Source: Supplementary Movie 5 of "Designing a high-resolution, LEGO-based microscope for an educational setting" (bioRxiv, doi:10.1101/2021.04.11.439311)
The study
The authors design a microscope from LEGO bricks and low-cost lenses, characterise its optics, propose simple biophysics experiments for it, and test its use as a teaching tool with students aged 9 to 13.

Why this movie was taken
It is one of the example experiments, on osmosis in plant cells. A single layer of red onion epidermal cells lies in water under a cover slip, sealed on two opposite sides and open on the other two so that liquid can be exchanged. The cells are unlabelled; the colour is the onion's own pigment, seen in transmitted LED light and recorded with a smartphone. A drop of 1 M NaCl is put at one open side at about 30 s, with absorbing paper at the other side; at about 5 min it is replaced with distilled water. Text in the frames marks solution changes ("Add pure H2O"). Single panel; printed clock in min:s, 00:01 to 06:33, about 1 s per frame. Scale bar 100 µm. The objective used for this movie is not stated.

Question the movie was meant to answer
Does the appearance of the onion cells change when the surrounding liquid is changed, and if so how, where and when?

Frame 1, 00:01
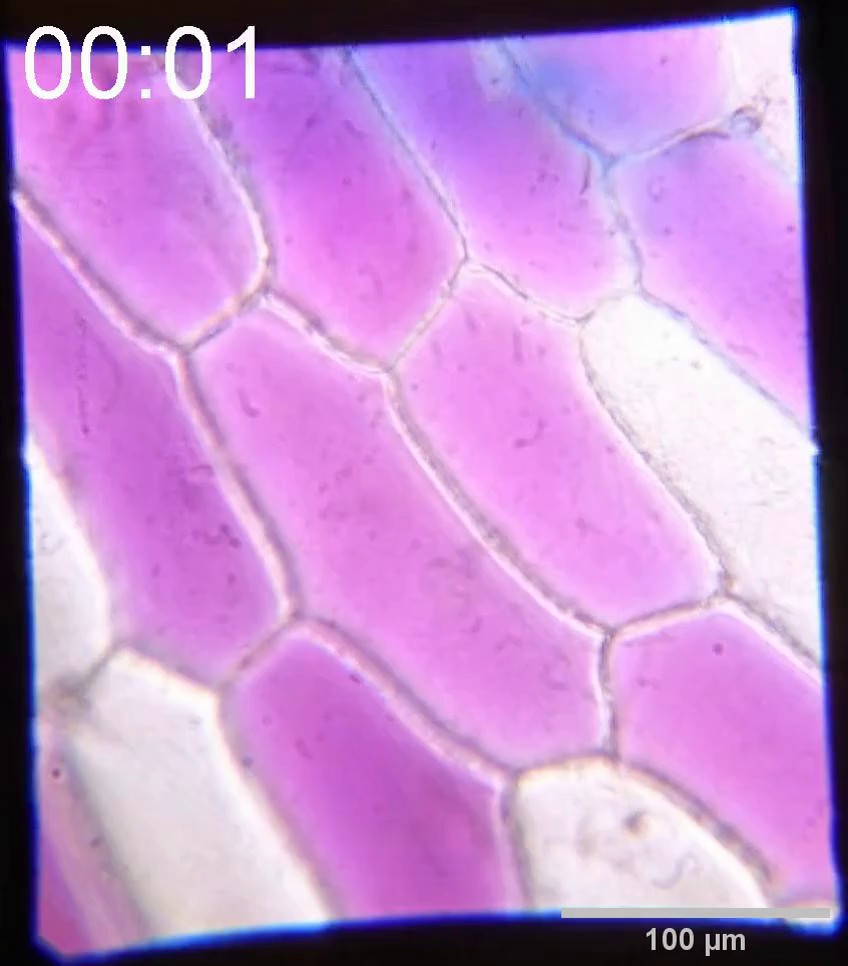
Each pigmented cell in this epidermal sheet is a water-filled pressure vessel: a stiff wall outside, a thin layer of cytoplasm pressed against it, and a large central vacuole that in mature onion epidermis takes up most of the volume. Anthocyanin dissolved in the vacuole supplies the contrast, so its outline traces the vacuole and, within a thin cytoplasmic layer, the living protoplast. In water, the solutes in the vacuole draw water in across the plasma membrane and tonoplast until the wall's resistance balances the inflow, which is turgor.

The cells look turgid now: pigment reaches the walls on all sides and into the corners, with no clear gap between protoplast and wall. Several neighbours are colourless; they may have been torn open when the layer was peeled and lost their sap, or may never have made pigment, and this frame cannot tell which. Differences in pigment shade between cells probably reflect sap concentration or pH, though uneven optics could contribute.

The salt will test the membranes. NaCl at 1 M is probably well above the sap's osmotic strength and passes through the wall, so intact protoplasts should lose water, shrink from the wall and concentrate their pigment; distilled water then tests whether they recover.

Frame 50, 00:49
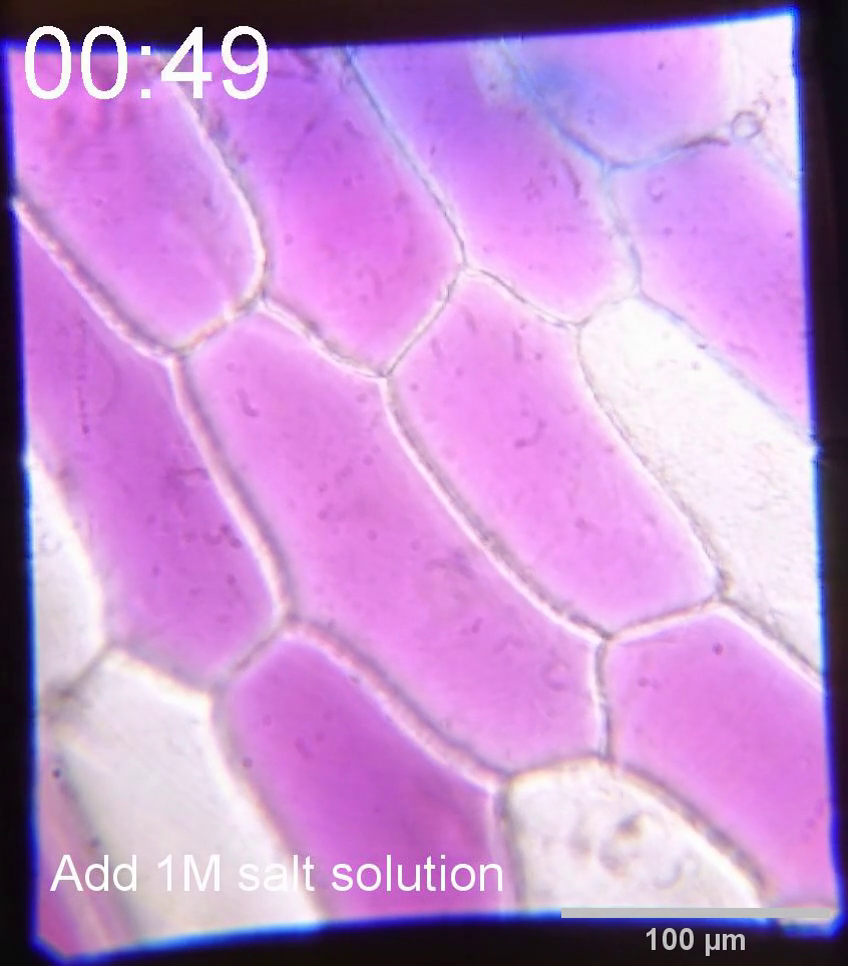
The cells have not plasmolysed yet: about 15 to 20 s after the salt is announced, pigment still reaches the walls and corners of every coloured cell, and no vacuole looks clearly darker. The protoplasts have therefore lost too little water to separate from their walls.

The delay probably has two parts. Salt must first travel under the cover slip, drawn by the absorbing paper, and mix with the water there. The cells must then lose turgor: as water leaves, the stretched wall relaxes with the protoplast still against it, so early water loss can be almost invisible.

Late in this interval the sheet moves a few micrometres, with walls sliding past dark specks that stay still, so those specks are probably dirt in the optics rather than organelles. Arriving liquid pushing the tissue is a likely cause; slight wall relaxation could contribute, but this shift alone cannot show that turgor has fallen.

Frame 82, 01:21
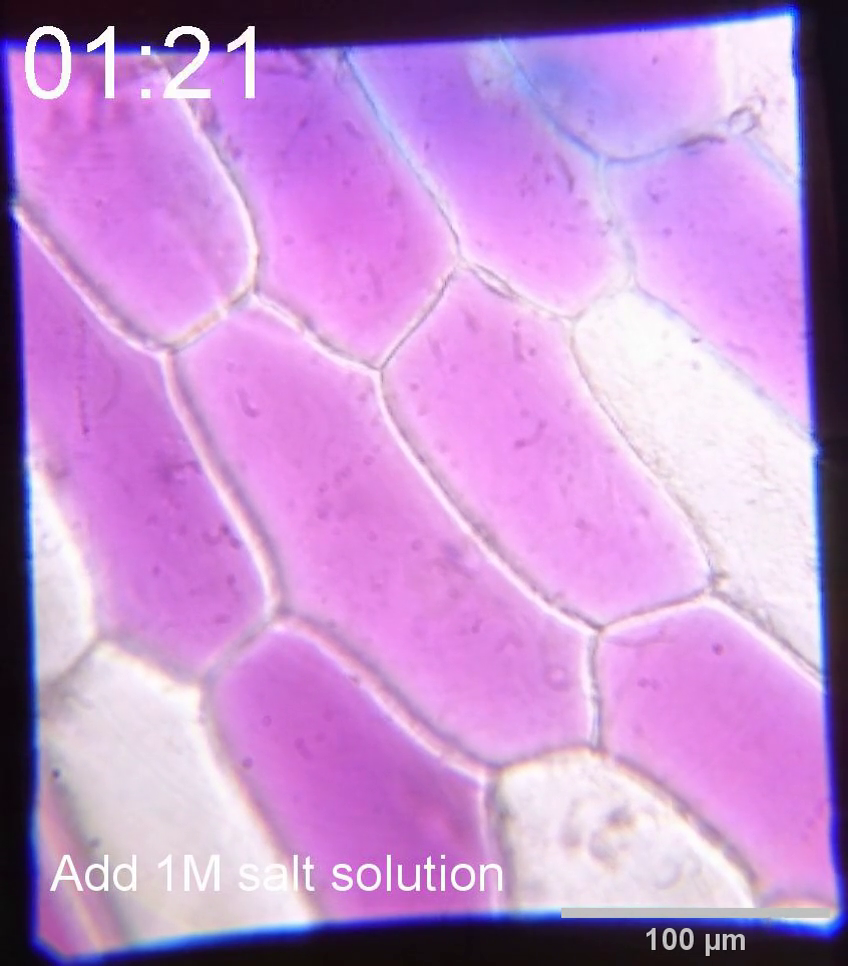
The cells are probably now losing turgor, but almost all of their protoplasts still fill their walls about 50 s after the salt was announced. Pigment remains against the side walls and is not clearly darker, so any loss of sap volume is still small.

The sheet has crept a few micrometres further while the fixed specks stayed put. The lower cell junctions have shifted somewhat more than the upper ones, as if the cells had shortened slightly. That is what stretched walls would do as pressure falls, though flow pushing or tilting the sheet could also explain it.

One local change may be more telling. From about 01:05, a narrow pale lens opens along the end wall between two pigmented neighbours, beside a three-way junction, and it persists. It could be a first pocket where a protoplast has let go of its wall, since corners are common starting points in other plasmolysing cells. A buckled or tilted wall would look similar, so plasmolysis is not yet established.

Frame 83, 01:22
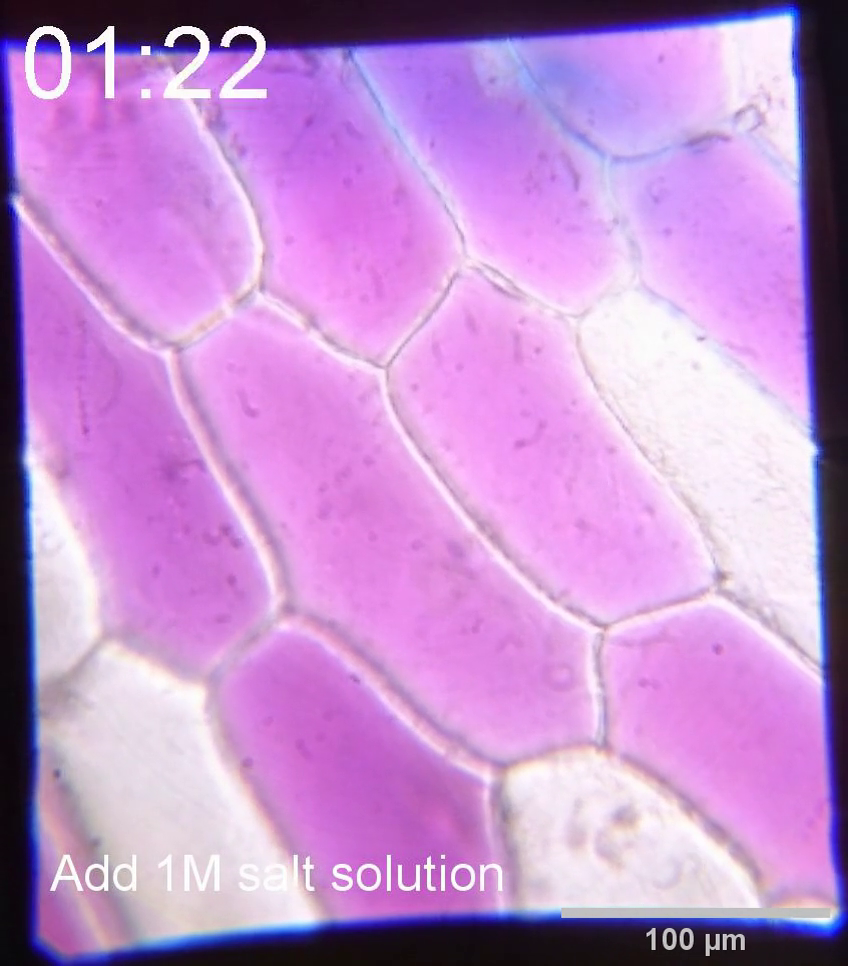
The cells show no new water loss in this second; instead the whole sheet slips sideways by about 2 to 3 µm. Walls and junctions of pigmented and colourless cells move in much the same direction by broadly similar amounts, while the dark specks again stay still. Osmotic shrinkage would draw junctions toward one another, so the tissue is mainly being carried, probably by liquid moving under the cover slip or by a nudge to the slide. That weakens the earlier reading of wall relaxation, although small shape changes could be hidden in the slip.

The pigmented protoplasts travel with their walls: sap still reaches the sides and corners and is not visibly darker, so they have not clearly let go. The pale lens on the end wall moves with its junction, which places it in the tissue rather than in the optics. It has not clearly widened, leaving both a plasmolysis pocket and a tilted wall possible.

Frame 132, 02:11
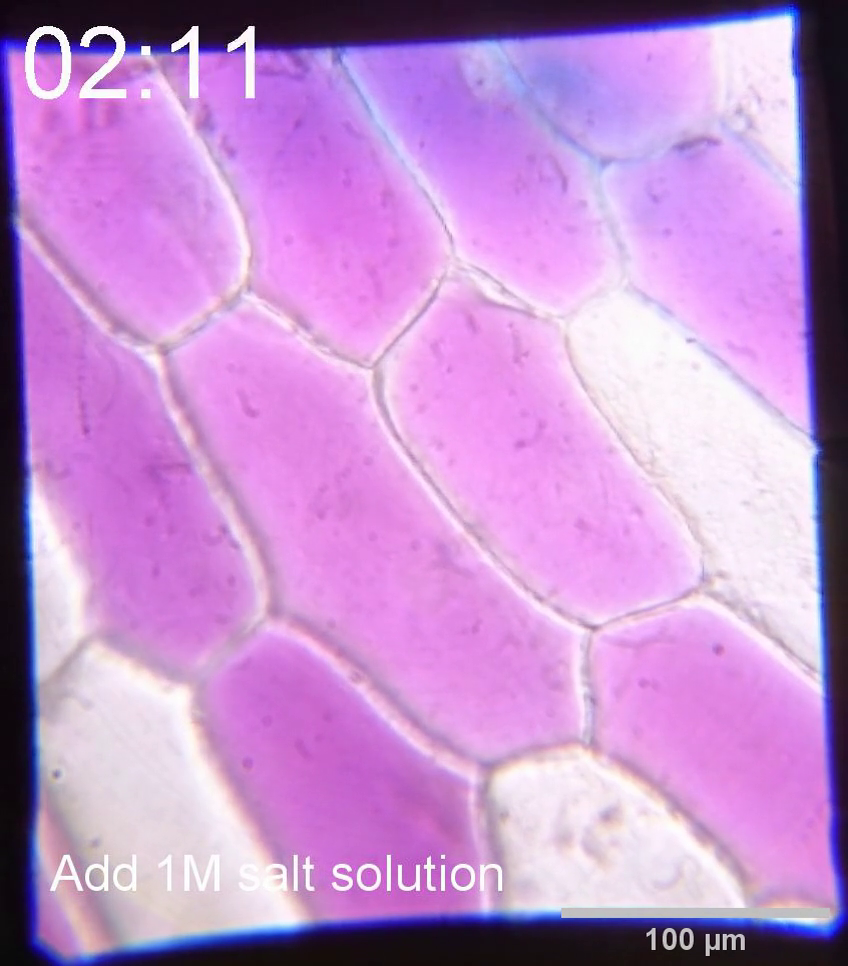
One pigmented protoplast, in the central cell just below the end wall with the persistent pale lens, now seems to be pulling away from that wall. By the end of the interval the lens has widened into a clear wedge, with a sharper pigment edge on its lower side. Pale space also shows inside the cell's neighbouring corner. This favours early plasmolysis over the tilted wall left open before, although a change in wall tilt could still contribute. Salt water passing through the wall would probably fill such a space as the vacuole loses water.

The other coloured protoplasts still largely fill their walls and are not clearly darker, so water loss remains small or uneven. Salt arrival, starting turgor and membrane adhesion to the wall could all differ between cells.

The sheet meanwhile drifts gradually by about 3 to 6 µm. Coloured and colourless cells move together, so this is mostly transport; unequal junction shifts leave room for slight wall relaxation.

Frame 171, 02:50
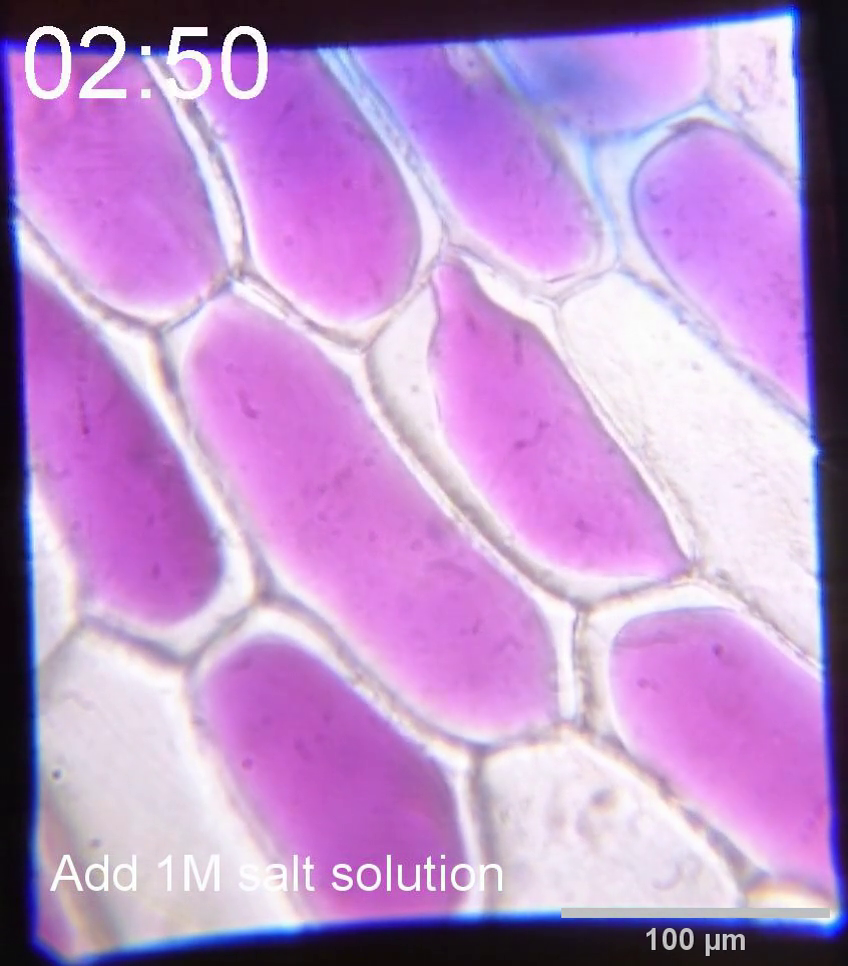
The pigmented cells are now clearly plasmolysing: their vacuoles lose water to the salt, and the protoplasts shrink inside walls that largely keep their polygonal shape. This confirms the early detachment suspected at the wedge. In that same central cell, a larger gap opens at another corner by about 02:18 and reaches roughly 30 µm from the corner. Neighbouring cells follow from about 02:21, first at corners and then along their sides, so the response is widespread but uneven. A rounded object sweeps across a colourless cell for a single frame at 02:21, so liquid was probably flowing over the tissue just then, and stronger salt may have been arriving.

Most protoplasts round up, while the central one is drawn in on one side and still reaches its wall at two corners, probably because its membrane adheres there. The gaps stay colourless, so the tonoplast is retaining anthocyanin while salt solution probably enters through the wall. Sap darkens, most clearly in the strongly pigmented cell beside the long central one, as expected if pigment concentrates.

The colourless cells show no retracting protoplast, which favours dead or emptied cells, though an unpigmented protoplast could be missed.

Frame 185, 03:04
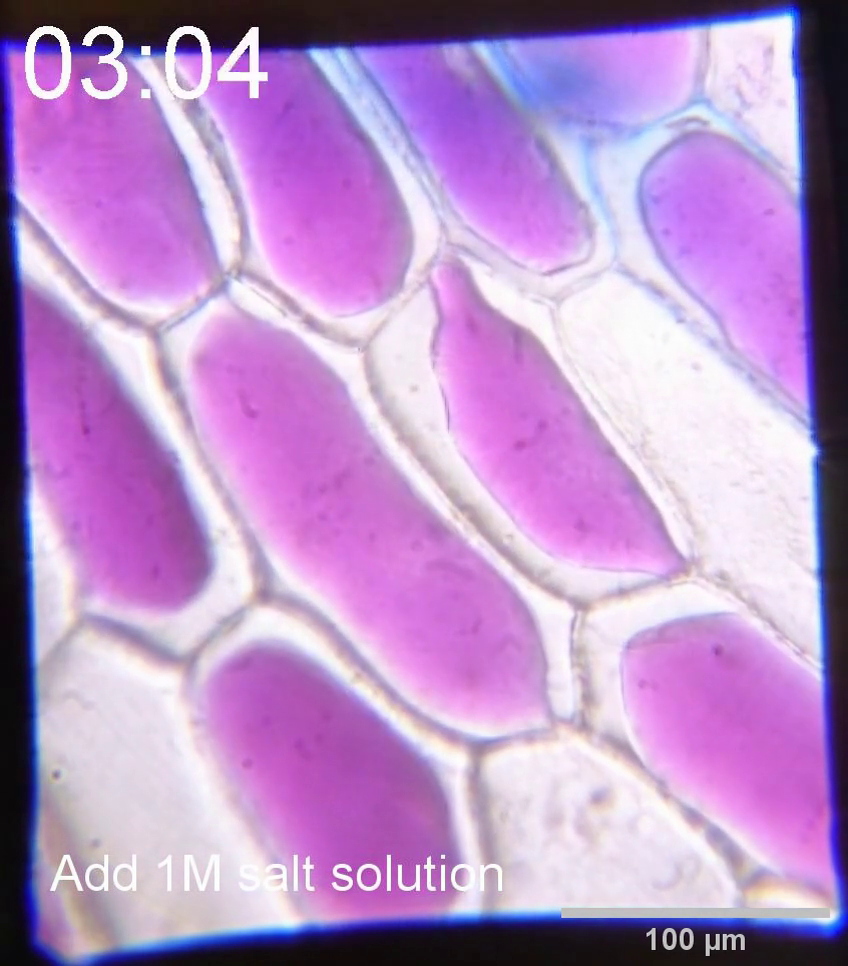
The protoplasts keep losing water, and plasmolysis deepens steadily without a visible jump. The end of the strongly pigmented cell beside the long central one retreats about 5 µm further, and the cell below and to the side of the central pair pulls back by a similar amount. The wall junctions now hardly move, so this is shrinkage of the protoplasts rather than drift of the sheet. The limp walls no longer follow the cell contents, and salt solution probably fills the widening gaps.

Adhesion increasingly shapes the result. The central protoplast still holds two corners, and its sides hollow between them, drawing the held ends into narrower points. Membrane–wall attachments, such as the Hechtian strands known from other onion cells, could anchor it, but none are resolved here. Its neighbours, less restrained at their visible ends, stay mostly rounded.

The gaps remain colourless, so the tonoplasts still hold their anthocyanin. Sap looks slightly darker in several cells, consistent with further concentration. The continuing retreat suggests osmotic equilibrium has not yet been reached.

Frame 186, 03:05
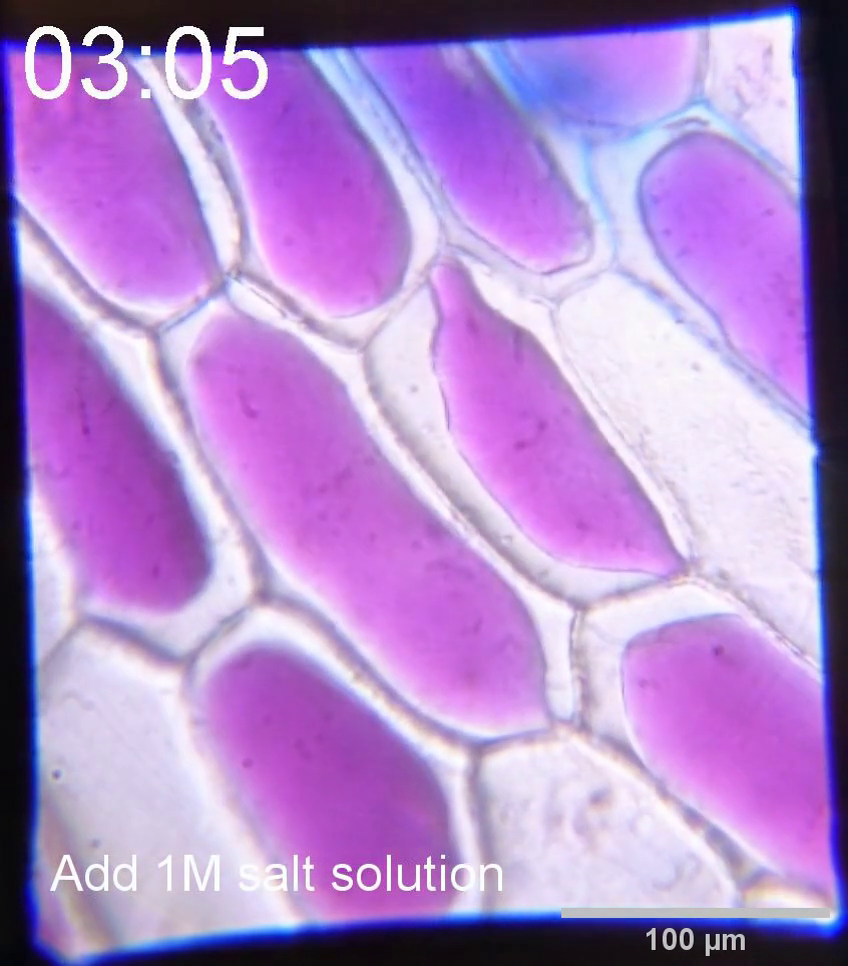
The protoplasts show no measurable further shrinkage in this second. Their edges, the gaps around them and the wall junctions all stay in place, and the central protoplast keeps both of its attached corners. This does not mean water loss has stopped: at the recent pace of about 5 µm in 14 s, an edge would retreat only about 0.4 µm, too little to see here. Plasmolysis is therefore slow at this scale, probably because water leaves gradually across the membranes as the sap approaches balance with the salt outside.

The pigment looks slightly deeper and cooler, but the colourless cells and the gaps take on the same tint at once, so this is probably the phone's colour adjustment rather than sap concentrating or anthocyanin leaking. The slight darkening noted at 03:04 is thus weaker evidence for concentration than the retreat of the protoplast edges.

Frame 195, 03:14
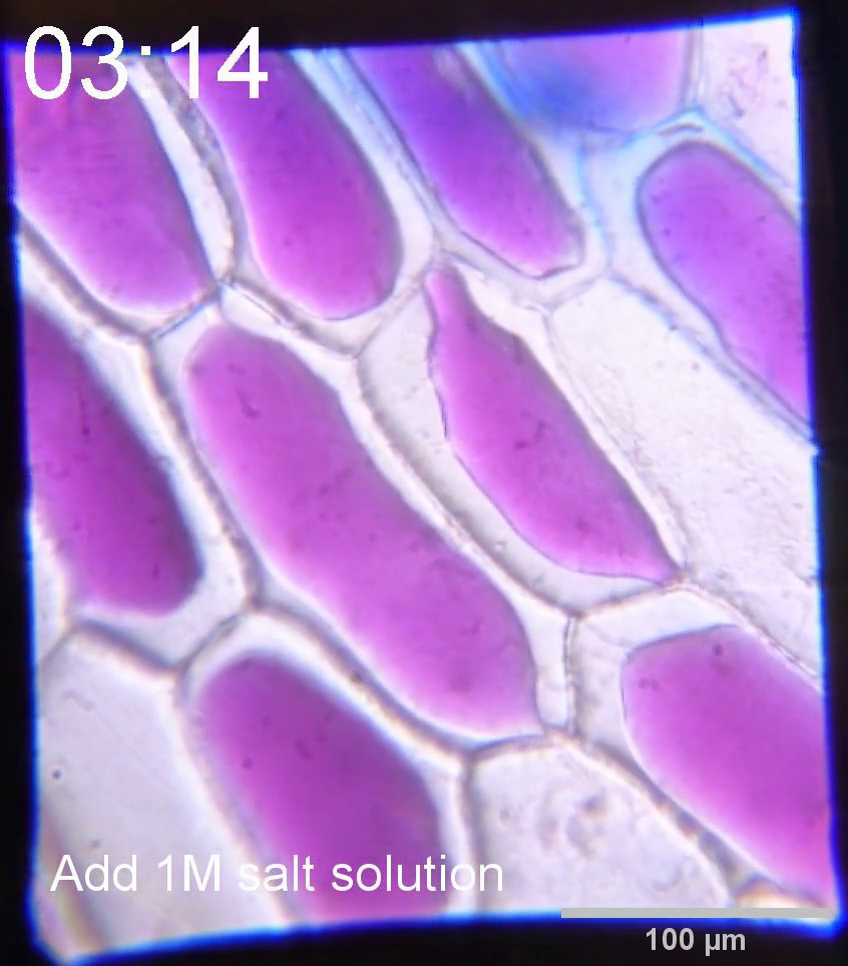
The protoplasts are still losing water, slowly, so the stillness at 03:05 was too short to show movement rather than an end point. Measured against their own walls, the ends of the strongly pigmented cell and of the cell below the long central one retreat by roughly another 2 µm. That is no faster than before 03:04, and perhaps slower, as expected while concentrating sap narrows the osmotic difference.

The small central protoplast changes most in shape. It becomes slimmer and its upper neck thinner, with more empty space along both sides, while its upper tip stays close to the corner. Continued shrinkage between held ends would do this. Its lower tip now looks drawn out and may have slipped slightly from its corner, so that attachment could be yielding.

Walls of coloured and colourless cells also drift together by about 3 to 4 µm past stationary specks, so the sheet is again being carried. The gaps remain colourless, so the tonoplasts still appear to be retaining their anthocyanin.

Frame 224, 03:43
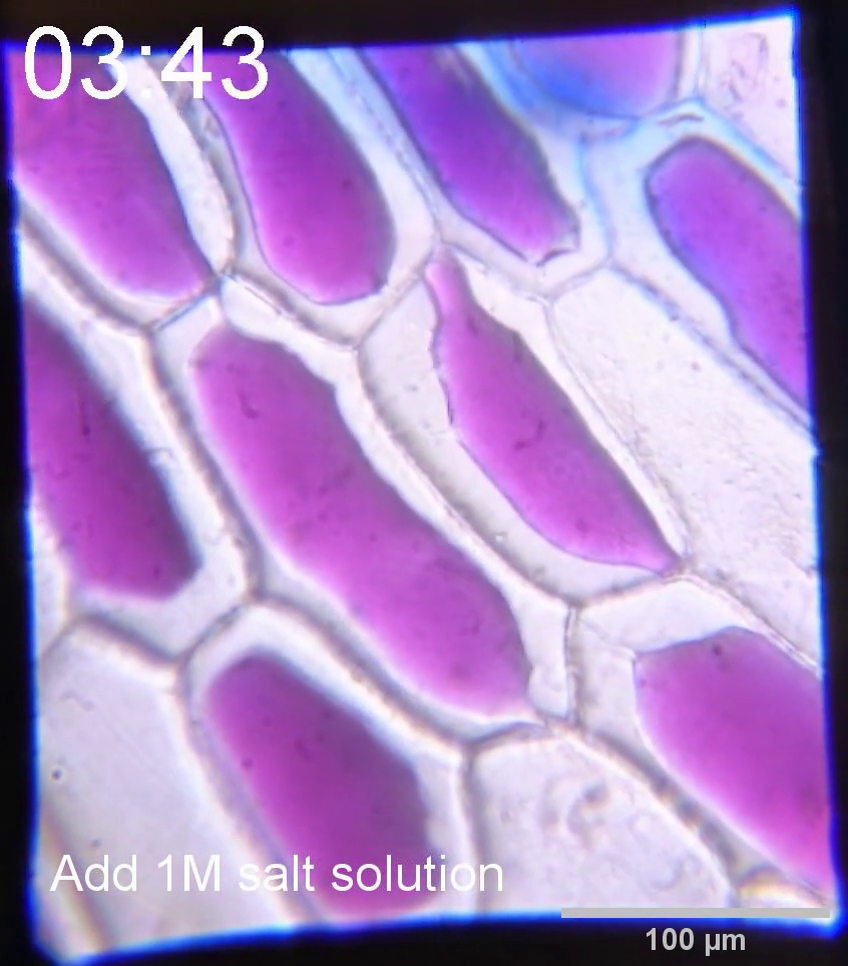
The protoplasts are still losing water, and the loss is steady but slower than before 03:04. Measured against their walls, protoplast ends retreat by roughly 2 to 6 µm in 29 s: least in the strongly pigmented cell, and most at the lower end of the long central protoplast and in the cell below and to the side of the central pair. A shrinking osmotic difference would explain the slowing, though incomplete salt exchange or membrane resistance could contribute.

The long central protoplast no longer shrinks as a smooth, rounded body. Hollows form along its side facing the small central cell, while its lower end pulls further from the end wall. Uneven membrane–wall adhesion or resistance from the cortical cytoplasm probably makes this scalloped edge; no strands are resolved.

The small central protoplast narrows further, yet both tips remain at their corners, so the yielding attachment suggested at 03:14 is not supported. Sap looks somewhat deeper, consistent with concentration, while the gaps stay colourless, with no sign of anthocyanin leaking.

